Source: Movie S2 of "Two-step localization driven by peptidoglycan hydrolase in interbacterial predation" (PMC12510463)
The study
The authors pair the predatory, flagella-less bacterium Lysobacter enzymogenes, which moves by type IV pili, with a Gram-positive prey, Staphylococcus aureus. They study how the predator finds its prey, using gene deletions, biochemistry and tracking of single cells.

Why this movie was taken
It is one of the single-cell recordings of a predator-prey pair. Holographic optical tweezers (laser traps) place one cell of each species a set distance apart, about 4 µm in the matching figure; the trapping is then cancelled and the cells are tracked. L. enzymogenes is rod-shaped and S. aureus spherical. The predator appears to be wild type, but this is not stated for the movie. The view is a single greyscale panel; no fluorescent marker is mentioned. The authors measured centre-to-centre distance in this movie every 1 s from 0 to 14 s. No clock or scale bar is visible in the first and last frames, and the moment of trap release is not marked there. Neither cell is labelled, and other objects in the field are not identified.

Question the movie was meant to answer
Once the traps are off, how do the positions of the two cells and the distance between them change over time?

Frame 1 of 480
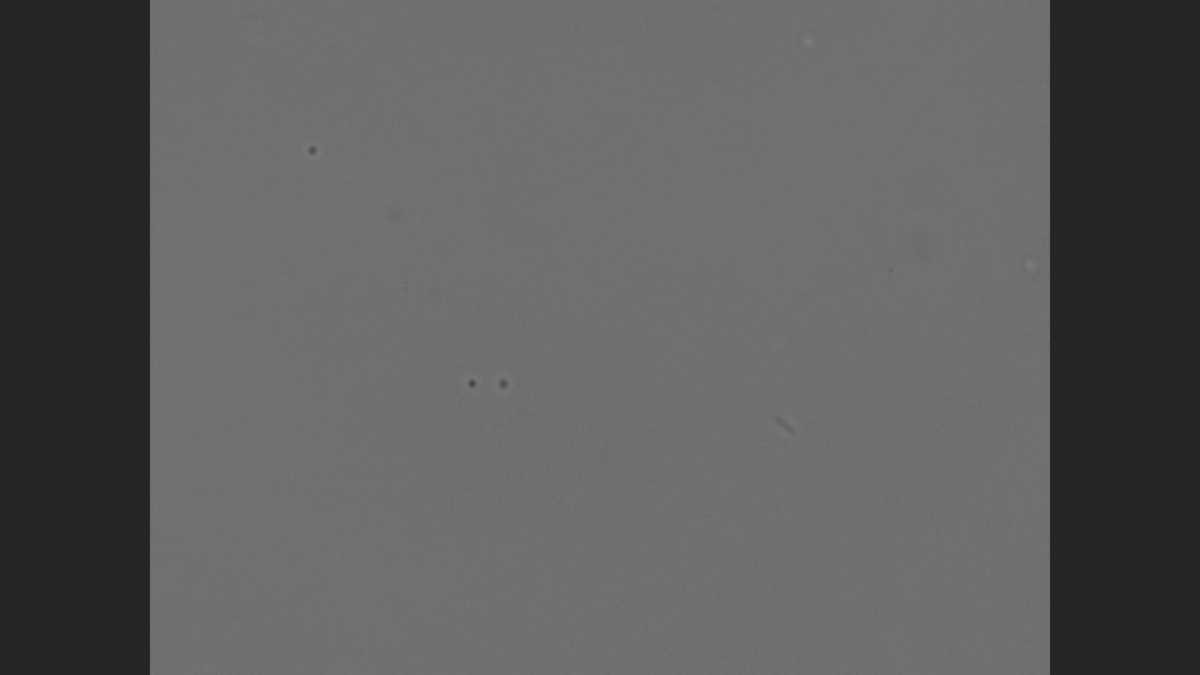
Two bacteria sit side by side in open liquid, probably the trapped predator-prey pair: *Lysobacter enzymogenes*, a rod without flagella, and *Staphylococcus aureus*, a non-motile coccus. Both look like compact dots, which fits optical trapping, because a rod in a single trap tends to turn its long axis along the beam (PMC5318951), so that we see it end-on. That leaves shape unable to tell predator from prey for now. One cell is slightly darker and crisper than the other, but such contrast also depends on depth and does not settle which is the rod. If they are the pair, the gap between them should be near the intended 4 µm, several coccus widths, so the cell bodies are not touching.

*L. enzymogenes* normally moves by extending type IV pili, anchoring their tips and retracting them to drag the cell forward. Pili are too thin to see here, so any pulling must be inferred from cell movement. Once the traps are off, a passive cell should only jiggle by Brownian motion or drift with flow, whereas a sustained, one-sided closing of the gap would suggest active approach.

Elsewhere a rod lies flat, probably an untrapped *Lysobacter*, and a lone round cell, possibly *S. aureus*, sits far from the pair. Such bystanders can reveal shared drift. One frame cannot show whether the traps are still on.

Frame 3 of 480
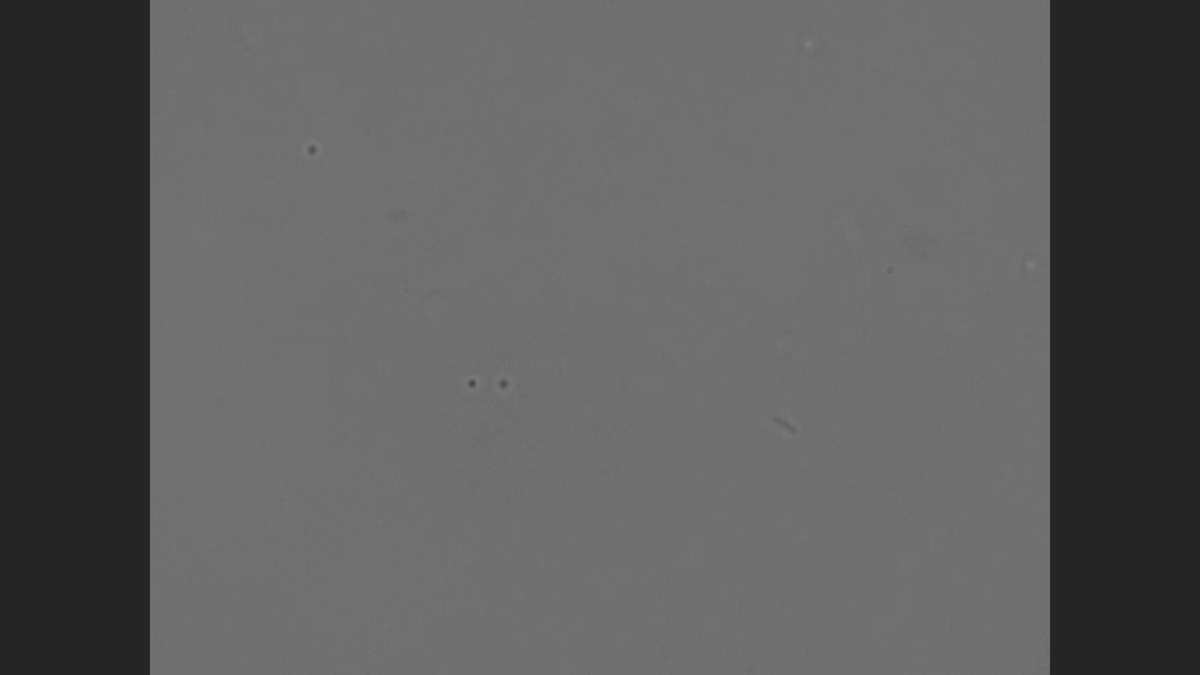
Neither cell of the presumed pair has begun to approach the other. Both hold their places and the gap between them is unchanged, with no shift beyond frame-to-frame flicker. Both still look compact and round, so whichever is the *Lysobacter* rod, it has not visibly tipped over as a rod freed from an upright trap might.

This stillness says little about the predator's pili, because only two frame steps have passed, probably a small fraction of a second. Type IV pili in other bacteria typically retract at one to two micrometres per second (PMC3691265), so even an active pull might barely show yet. The cells may still be held by the traps, or may simply have had too little time to diffuse. The in-focus lone round cell and the flat rod also stay essentially in place, so there is no sign of bulk flow. This interval serves as a baseline for the separation.

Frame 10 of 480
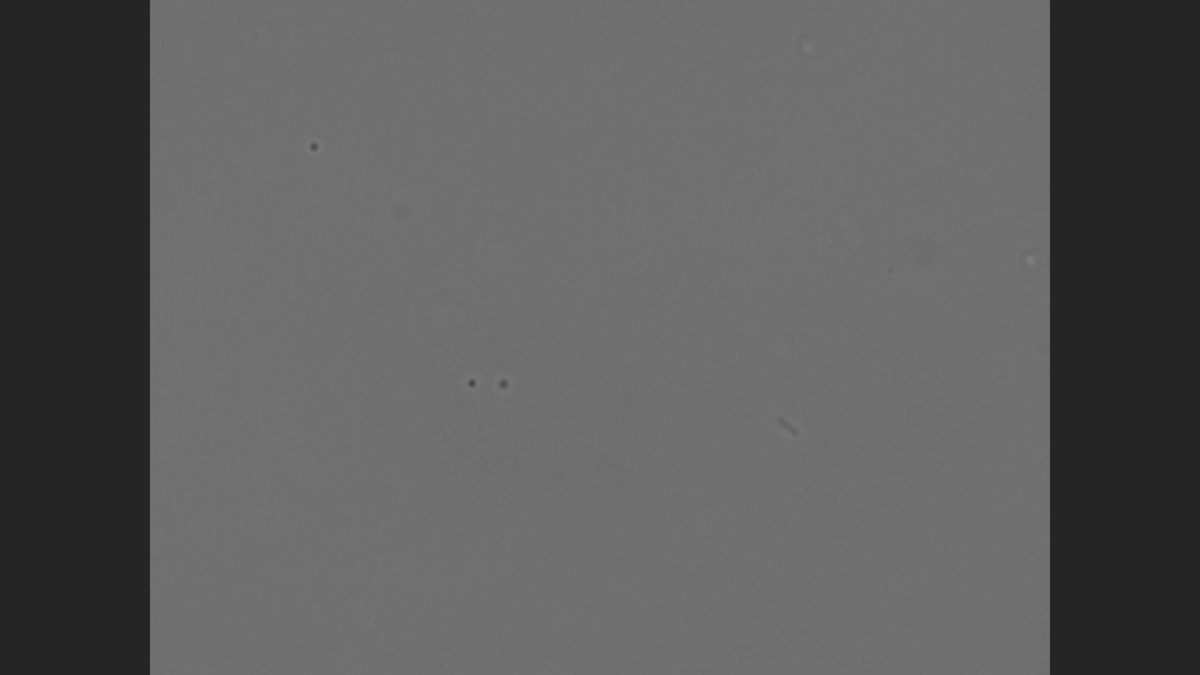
The presumed pair is probably still held in the laser traps. The free cells around it are visibly jostled by Brownian motion, yet both members of the pair stay in place with an unchanged gap. The lone round cell has wandered by roughly half its own width, the flat rod has shifted slightly and turned a little, and out-of-focus cells have moved in differing directions. Such uncoordinated steps fit thermal motion better than shared flow. If the pair's gap is about 4 µm, the lone cell moved a few tenths of a micrometre, a reasonable diffusive step for a micrometre-sized coccus in a fraction of a second.

A freed coccus beside them should jiggle about as much, so the pair's stillness points to confinement, although sticking to the glass could look the same. Both cells also remain compact, as expected if the *Lysobacter* rod is held upright. There is still no sign of pilus-driven approach, and a trap could mask weak pulling.

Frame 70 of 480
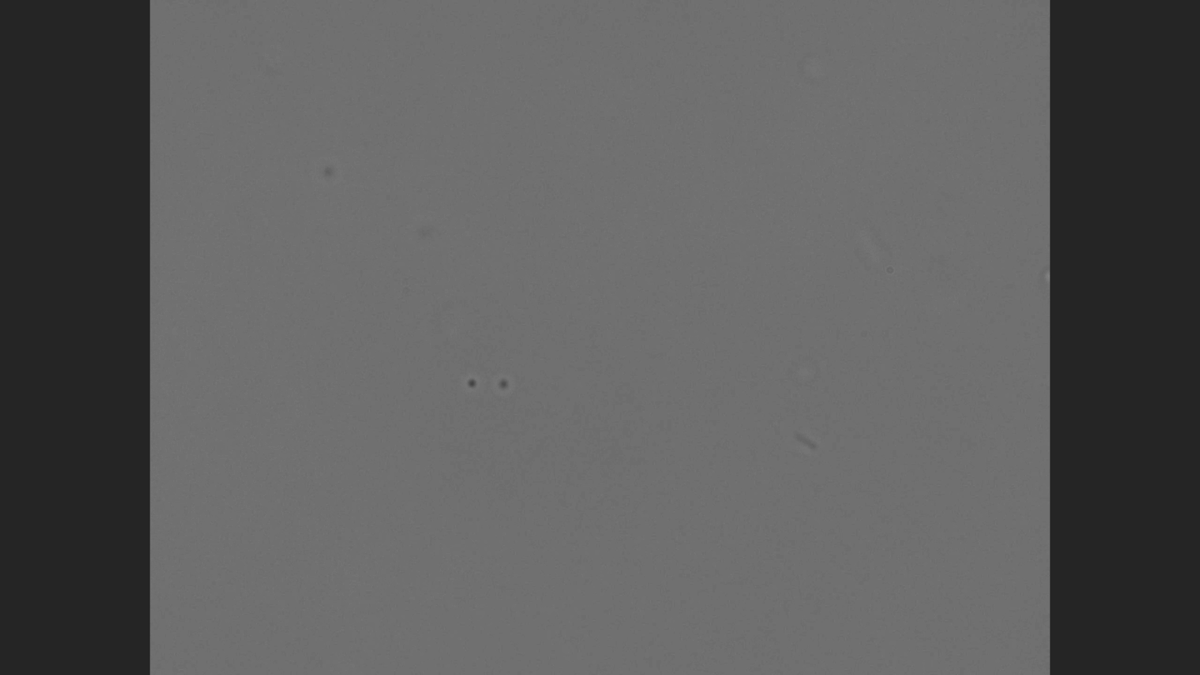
The presumed pair is still held in place, now against a current that carries every free cell past it. The lone round cell, the flat rod and several out-of-focus cells all move the same general way, by roughly 3 to 4 µm if the pair's gap is 4 µm. This corrects my earlier reading of purely uncoordinated motion: a slow shared drift was probably hidden by Brownian jostling over the shorter interval. Differences in each cell's path and the flat rod's small turns fit thermal motion on top of flow, and the lone cell blurs as it leaves the focal plane.

Against this drift, the pair's fixed positions, constant gap and steady focus strengthen the case that the traps are still on, though attachment to the glass remains possible. Both cells stay compact, and neither approaches the other. Any later pilus-driven approach by *Lysobacter* must therefore be judged from motion relative to its partner, because freed cells would be swept along together.

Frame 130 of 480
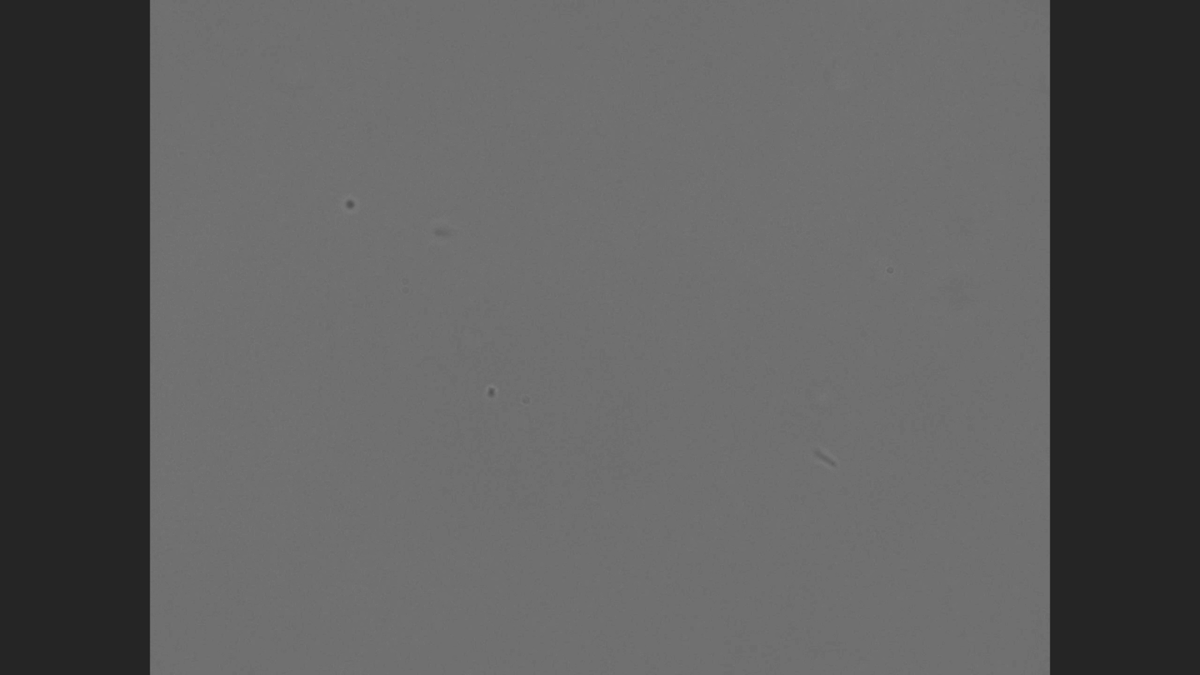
The laser traps have probably just been switched off, since both cells of the pair, fixed through frame 90, jump loose together at frame 91. They travel in the same general direction as the lone round cell and flat rod, so most of this motion is probably shared flow. This simultaneous release argues against sticking to the glass.

The predator shows no net approach yet. If the initial separation was 4 µm, the gap stays there until about frame 105, widens to about 5 µm by frames 116 to 125, then eases back to about 4.5 µm, changes that Brownian motion and uneven flow could produce. The fainter cell turns ring-like and almost vanishes as it leaves focus, so the true three-dimensional distance may be larger.

Its partner now looks slightly elongated, as a freed upright *Lysobacter* would if it began to tilt. The crisper cell is therefore probably the predator, and the ring-like one the *S. aureus* coccus. Pilus-driven pulling remains unsupported.

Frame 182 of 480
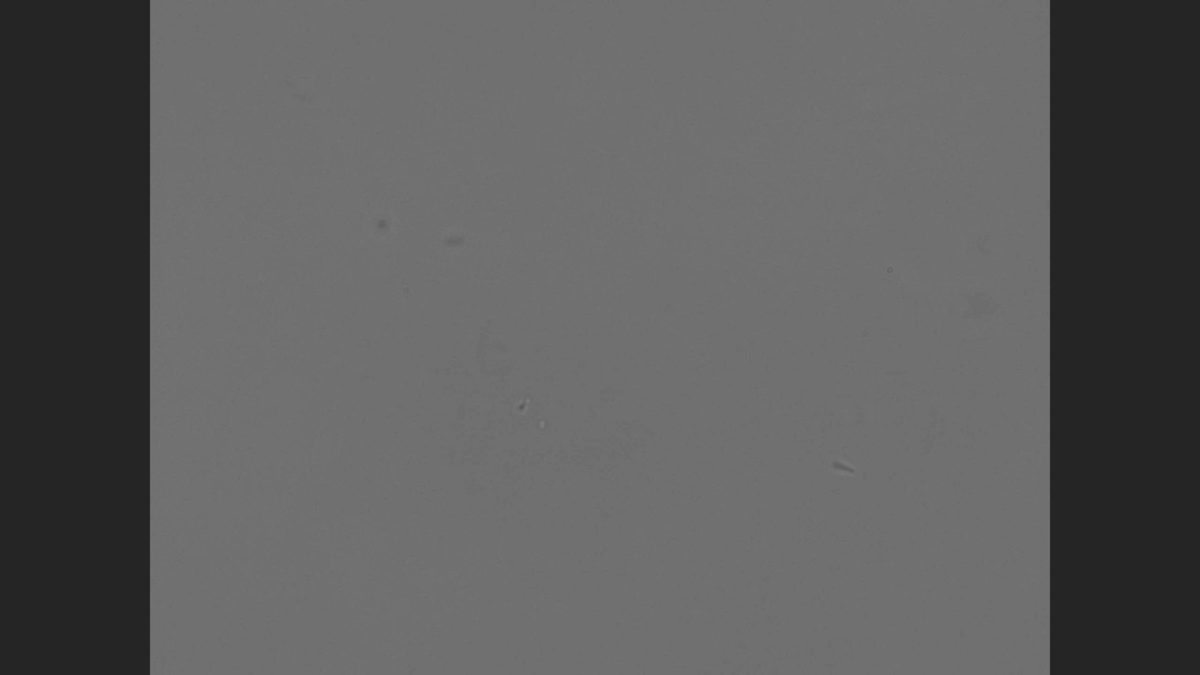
The pair closes its gap for the first time since release, though chance could still explain it. If the initial separation was 4 µm, the gap stays near 4.5 µm until about frame 147, falls to roughly 3 µm by frame 173, then stops shrinking. The cells do not touch.

The partner of the ring-like cell now looks like a short, tilted two-ended body, strengthening the case that it is *Lysobacter*. The other stays round and flips between dark and bright as it crosses focus, probably the *S. aureus* coccus.

The presumed predator gains on the coccus while both move with the drift, as type IV pilus retraction could produce. Yet the free round cell travels slightly farther than the predator and gains even more on a nearby blurred rod, so uneven flow and diffusion could do the same. The predator's visible long axis also does not point at the coccus, offering no extra support for pulling by pili at its pole.

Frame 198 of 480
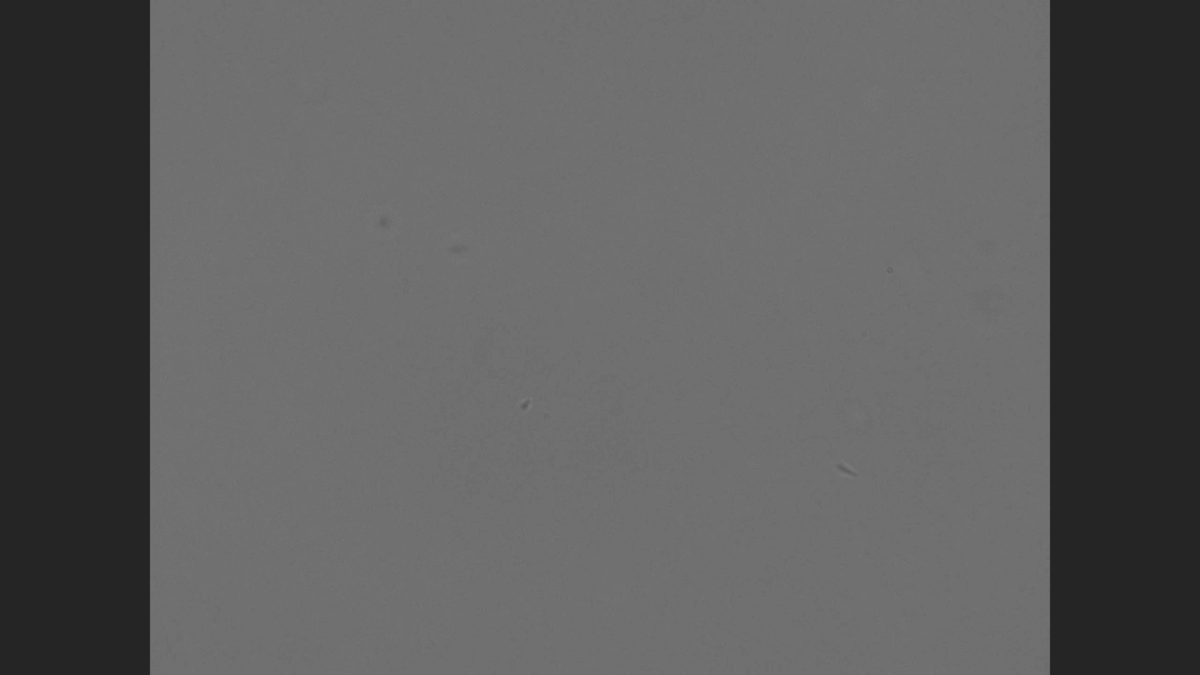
The pair remains close but apart, and the gap narrows only in passing. If it began at 4 µm, it goes from about 3.4 µm to roughly 2.7 µm by frame 190, holds until frame 195, and is back near 3 µm by frame 198. The coccus makes most of this small step, while the presumed *Lysobacter* hardly moves, so this is not the predator travelling toward its prey. A pilus already attached to the coccus could reel in a partner that diffuses freely in open liquid, but diffusion explains the step and its reversal just as well: the blurred rod elsewhere shifts about 1 µm, as far as the coccus does.

The predator's visible axis stays nearly at right angles to the line toward the coccus, which gives no support to pulling from a pole facing the prey. The coccus brightens, dims and almost vanishes by frame 198. This probably reflects movement through focus rather than lysis, and leaves the final gap uncertain. The bystanders shift little or in differing directions, so the shared current is now weak.

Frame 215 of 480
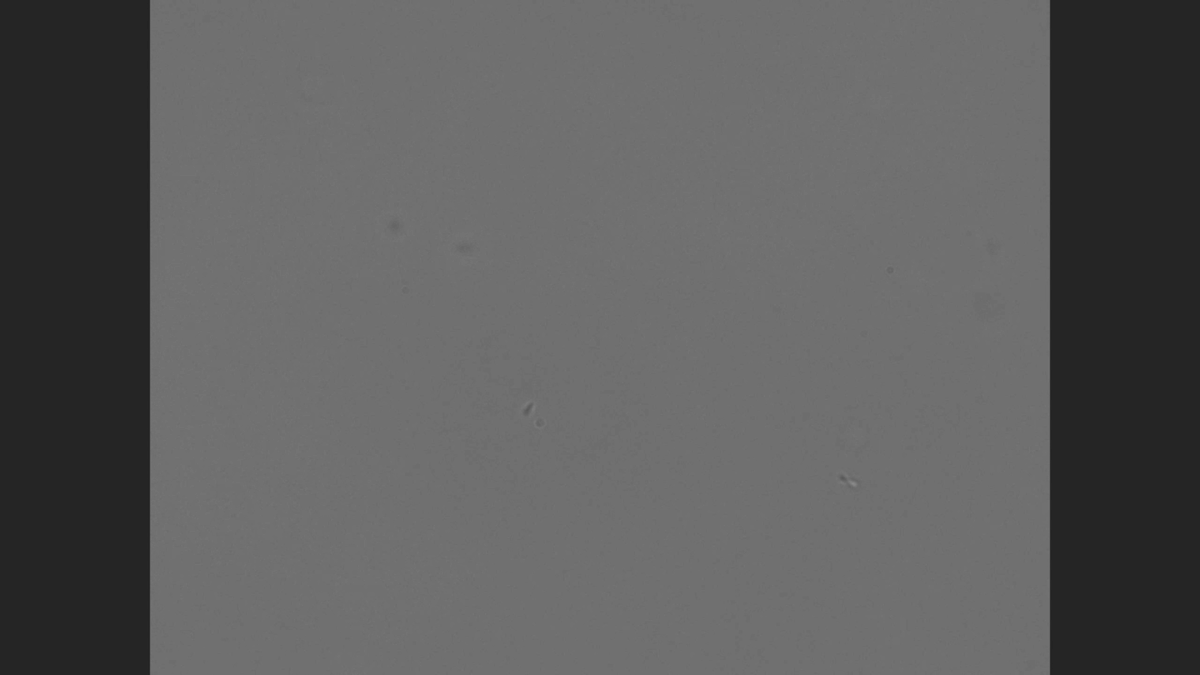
The predator and prey come closer, and both contribute. If the pair began at 4 µm, the gap falls from about 3.5 µm at frame 201 to about 2.2 µm at frame 215, still without contact. The *S. aureus* coccus makes the larger move, roughly 1.2 µm, while *Lysobacter* shifts about 0.7 µm.

The predator's step may be partly drift, since other cells move about as far or farther in similar directions. The coccus goes partly against the sideways motion of nearby blurred cells. A pilus already attached to it could pull both partners together this way, but a single diffusive excursion remains plausible.

*Lysobacter* now looks more clearly rod-shaped, as it would after tipping flatter, yet its flank still faces the prey, so these frames do not show a pole-led approach. The coccus vanishes and returns round and dark, confirming that its earlier fading was a change of focus rather than lysis.

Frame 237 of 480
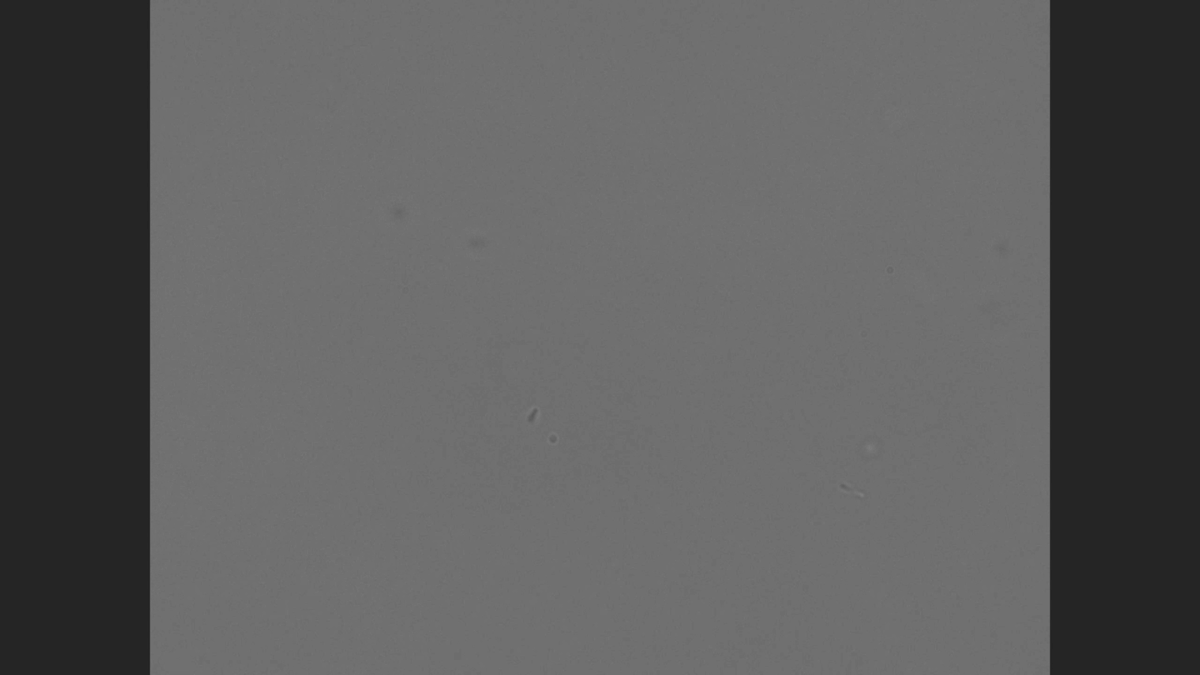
The predator loses all of the ground it had gained. If the pair began at 4 µm, the gap opens from about 2.2 µm to about 3 µm by frame 222 and roughly 4.3 µm by frame 233, then eases to about 4 µm. The *S. aureus* coccus causes this by moving away about 3 µm. *Lysobacter* shifts only about 1 µm in the same general direction, spread over the whole interval, so it trails along and is outpaced.

This weakens the idea in my last note that an attached pilus was reeling the coccus in, since a steadily retracting tether should not let the gap double. A pilus could have detached or extended, but diffusion plus uneven flow is simpler: a ring-like free cell near the flat rod moves about as far in a similar direction, while other blurred cells move differently.

The predator still presents its flank to the prey. The coccus flips between bright, faint and dark, so it is still moving through focus and its depth remains uncertain.

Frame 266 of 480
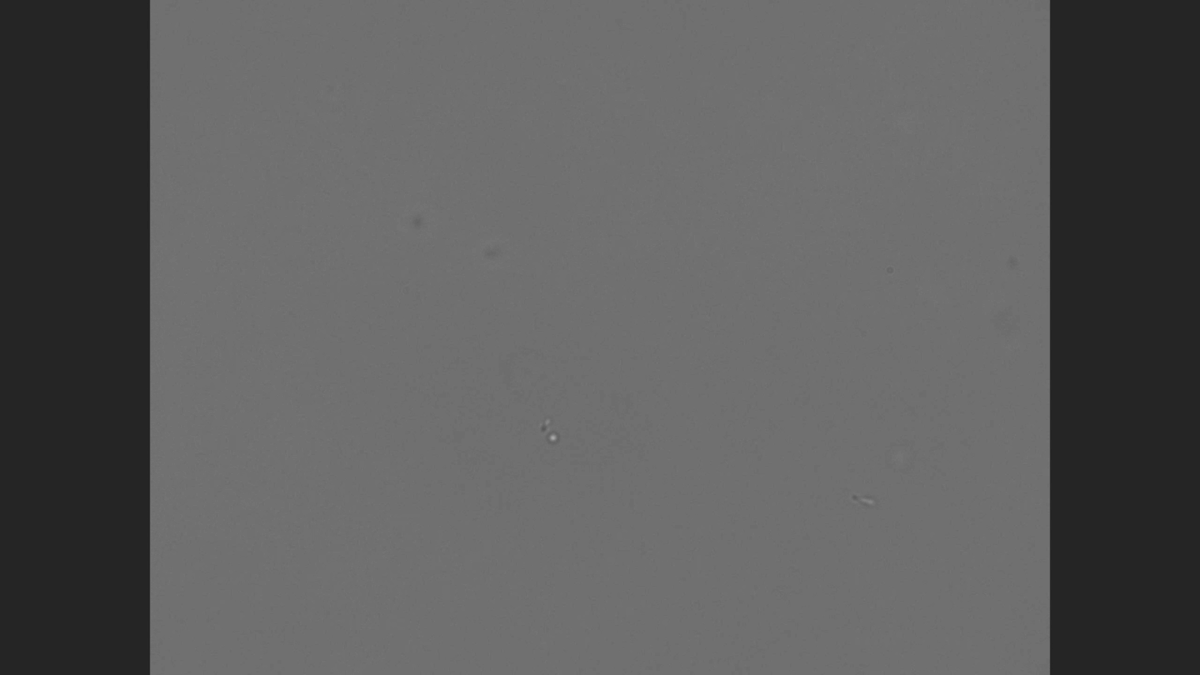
The predator and prey reach their closest separation so far. If the pair began at 4 µm, the gap shrinks from just under 4 µm to about 3 µm by frame 242, stalls near 2.5 µm between frames 251 and 256, then falls to roughly 1.7 µm. *Lysobacter* advances about 2 µm, quite evenly, while the *S. aureus* coccus first moves nearly 1 µm toward it and then stays almost in place.

The shared current explains much of the predator's advance, because the flat rod and the blurred cells travel about as far in nearly the same direction. Relative to that drift, the coccus is the partner that lags. An attached, retracting pilus could hold it back and draw it in, but diffusion or slower local flow could too.

The predator looks shorter and two-ended again, so it is probably tilting, and it still lies oblique to the prey. The coccus turns from dark to bright as it changes depth, so near-overlap in this view does not prove contact.

